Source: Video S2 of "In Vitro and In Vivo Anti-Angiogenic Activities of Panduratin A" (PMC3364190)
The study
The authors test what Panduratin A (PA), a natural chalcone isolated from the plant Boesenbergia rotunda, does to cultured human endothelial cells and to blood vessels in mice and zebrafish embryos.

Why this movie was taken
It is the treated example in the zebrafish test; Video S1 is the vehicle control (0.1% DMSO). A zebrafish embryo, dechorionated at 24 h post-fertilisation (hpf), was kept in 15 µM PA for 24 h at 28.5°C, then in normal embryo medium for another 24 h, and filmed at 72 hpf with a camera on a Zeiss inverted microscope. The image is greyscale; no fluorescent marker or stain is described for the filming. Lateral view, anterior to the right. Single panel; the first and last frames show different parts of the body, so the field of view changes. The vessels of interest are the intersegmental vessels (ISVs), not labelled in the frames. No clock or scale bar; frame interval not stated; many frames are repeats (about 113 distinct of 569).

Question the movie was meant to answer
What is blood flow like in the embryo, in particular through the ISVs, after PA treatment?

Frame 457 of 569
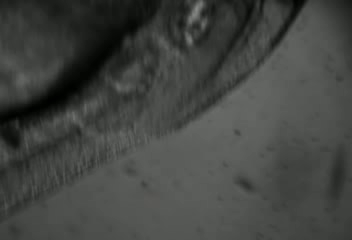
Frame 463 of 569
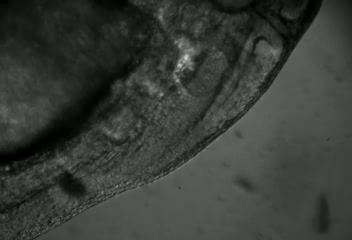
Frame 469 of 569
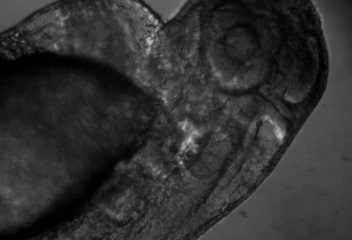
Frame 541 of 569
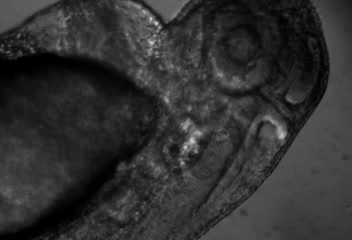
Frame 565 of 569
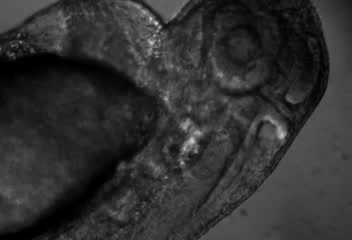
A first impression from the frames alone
The eye is translucent and no pigment cells are evident at a stated age of 72 hpf. The lens and retinal ring are readable through the eye, whereas the retina is normally dark at this age. The notes report pigment cells in the vehicle control, which makes a shared pigment blocker less likely. PA lowers tyrosinase activity in melanoma cells, as cited in the notes, so it may have blocked melanin synthesis independently of its vascular effect, and pigment did not return after 24 h of washout. Developmental delay or a different clutch are alternatives.

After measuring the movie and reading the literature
Drug-treated fish embryo lacks dark eye and skin pigment
The one zebrafish embryo filmed after Panduratin A treatment has a see-through eye and no recognisable dark skin cells, while the one filmed control has dark skin cells, but a stained treated fish in the same paper seems to keep pigment, so the drug cannot be named as the cause.

What cannot be tested comes first: there is one filmed treated embryo, no treated siblings, and no record of strain or pigment blockers. Cause is therefore open.

What is seen is clear. A three-day zebrafish normally has a nearly black eye and dark cells along its back (established knowledge). In 1 of 1 filmed embryo after Panduratin A (PA), lens and retinal layers show through the eye. Corrected with the movie's own empty field, the eye transmits about 0.23-0.43, no less than the neighbouring brain (0.20), while the yolk edge falls to zero. A thin dark rim remains, so faint pigment is possible. The control's eye is unreadable.

The 1 control embryo has a row of dark skin cells. Dorsal strips give 7, 8 and 7 peaks in three control fields and 1, 3 and 0 in three treated fields. At a stricter threshold these become 5, 6, 5 against 0, 0-1 and 0, whatever the strip position, and blurring the control does not erase its cells at the base threshold. The tail counts are not cleanly zero, and strong smoothing weakens the control too. Head and trunk probably belong to one embryo, though image matches are moderate.

Why is melanin missing? PA lowers tyrosinase activity in melanoma cells at doses below the one used here, and exposure began about when melanin appears. But the paper's own Fig 9B goes against a general block: its stained 72-hour PA embryo has two grey-black spots and a dark back, much like its control. Stain could mimic pigment, and this is one embryo. U0126-treated fish regain pigment slowly after removal; no recovery is evident here.

Toxicity is a serious rival: 16 of 63 treated embryos died by 72 hours, and the filmed one has a bent tail, large yolk and swollen pericardial region. A head-trunk angle of about 41-48 degrees suggests 48-55 hours, but delay alone would still leave a dark eye.

My judgement: batch, strain or medium difference about 40%, though without positive evidence; toxicity about 28%; direct melanin block about 27%; artefact under 5%. The observation is confirmed for this embryo; the interpretation cannot be told.

The paper never mentions pigment, and I found no fish report for PA. If real, it would be a new case of a known effect. The deciding test is one clutch without PTU, scored for eye and skin melanin at 48 and 72 hours across doses, with melanocyte markers and washout.

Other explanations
1. PA directly blocks melanin synthesis, about 27%. For: exposure began about when melanin appears (established knowledge); 1.25-2.5 uM PA cut tyrosinase activity 39-54% in UVA-treated mouse cells; eye and skin both lack melanin. Against: probable pigment in the Fig 9B PA embryo, though stain could make such spots; no visible recovery after 24 h washout, whereas U0126-treated fish slowly recover.
2. Severe toxicity with delay in this individual, about 28%. For: 16 of 63 treated embryos died by 72 hpf; bent tail, large yolk, swollen pericardial region, stage estimate 48-55 hpf; explains why Fig 9B's straighter embryo differs. Against: delay alone fails, as a normal eye is dark by 48 hpf (established knowledge), so pigment cells must also be harmed.
3. Optical artefact, under 5%: near-black yolk edge and stable eye profile speak against it; blurring does not erase the control's cells.
4. Copper limitation or MEK-like block: lookalikes, no direct evidence; a possible mechanism only.

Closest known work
Nearest opened: PMC12072697 (passages): PA lowers tyrosinase activity and melanin in UVA-treated B16F10 cells. Same compound and pathway; mouse cells, not fish. It cites Lee et al. 2010 on PA and melanin biosynthesis (not opened). Left as new: only a possible effect in a living fish, from one embryo.
PMC2359734 (opened in passages): U0126 removes all zebrafish melanin including the eye, short trunk, slow partial recovery; different compound and earlier exposure.
PMC2576455 (opened in passages): copper chelation by neocuproine removes zebrafish pigment; different compound.
PMC11962002 (review, opened in passages): lists the zebrafish PA work only as reduced vessel formation.
PMC7914499, PMC12899738 (not opened; search text): other tyrosinase or melanin inhibitors in zebrafish.

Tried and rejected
Whole-field blob counting: fired on vessels, edges and texture in both movies; replaced by dorsal strips with the control as positive case, then varied over offset, smoothing, threshold and blur. Control eye: unreadable even brightened. Splice to another embryo: not supported, but matches are moderate. Dark band between yolk and trunk in the PA embryo: continuous along the yolk, read as edge shading, not proven. My earlier ranking of direct melanin block first (about 40%) was dropped after enlarging Fig 9B.

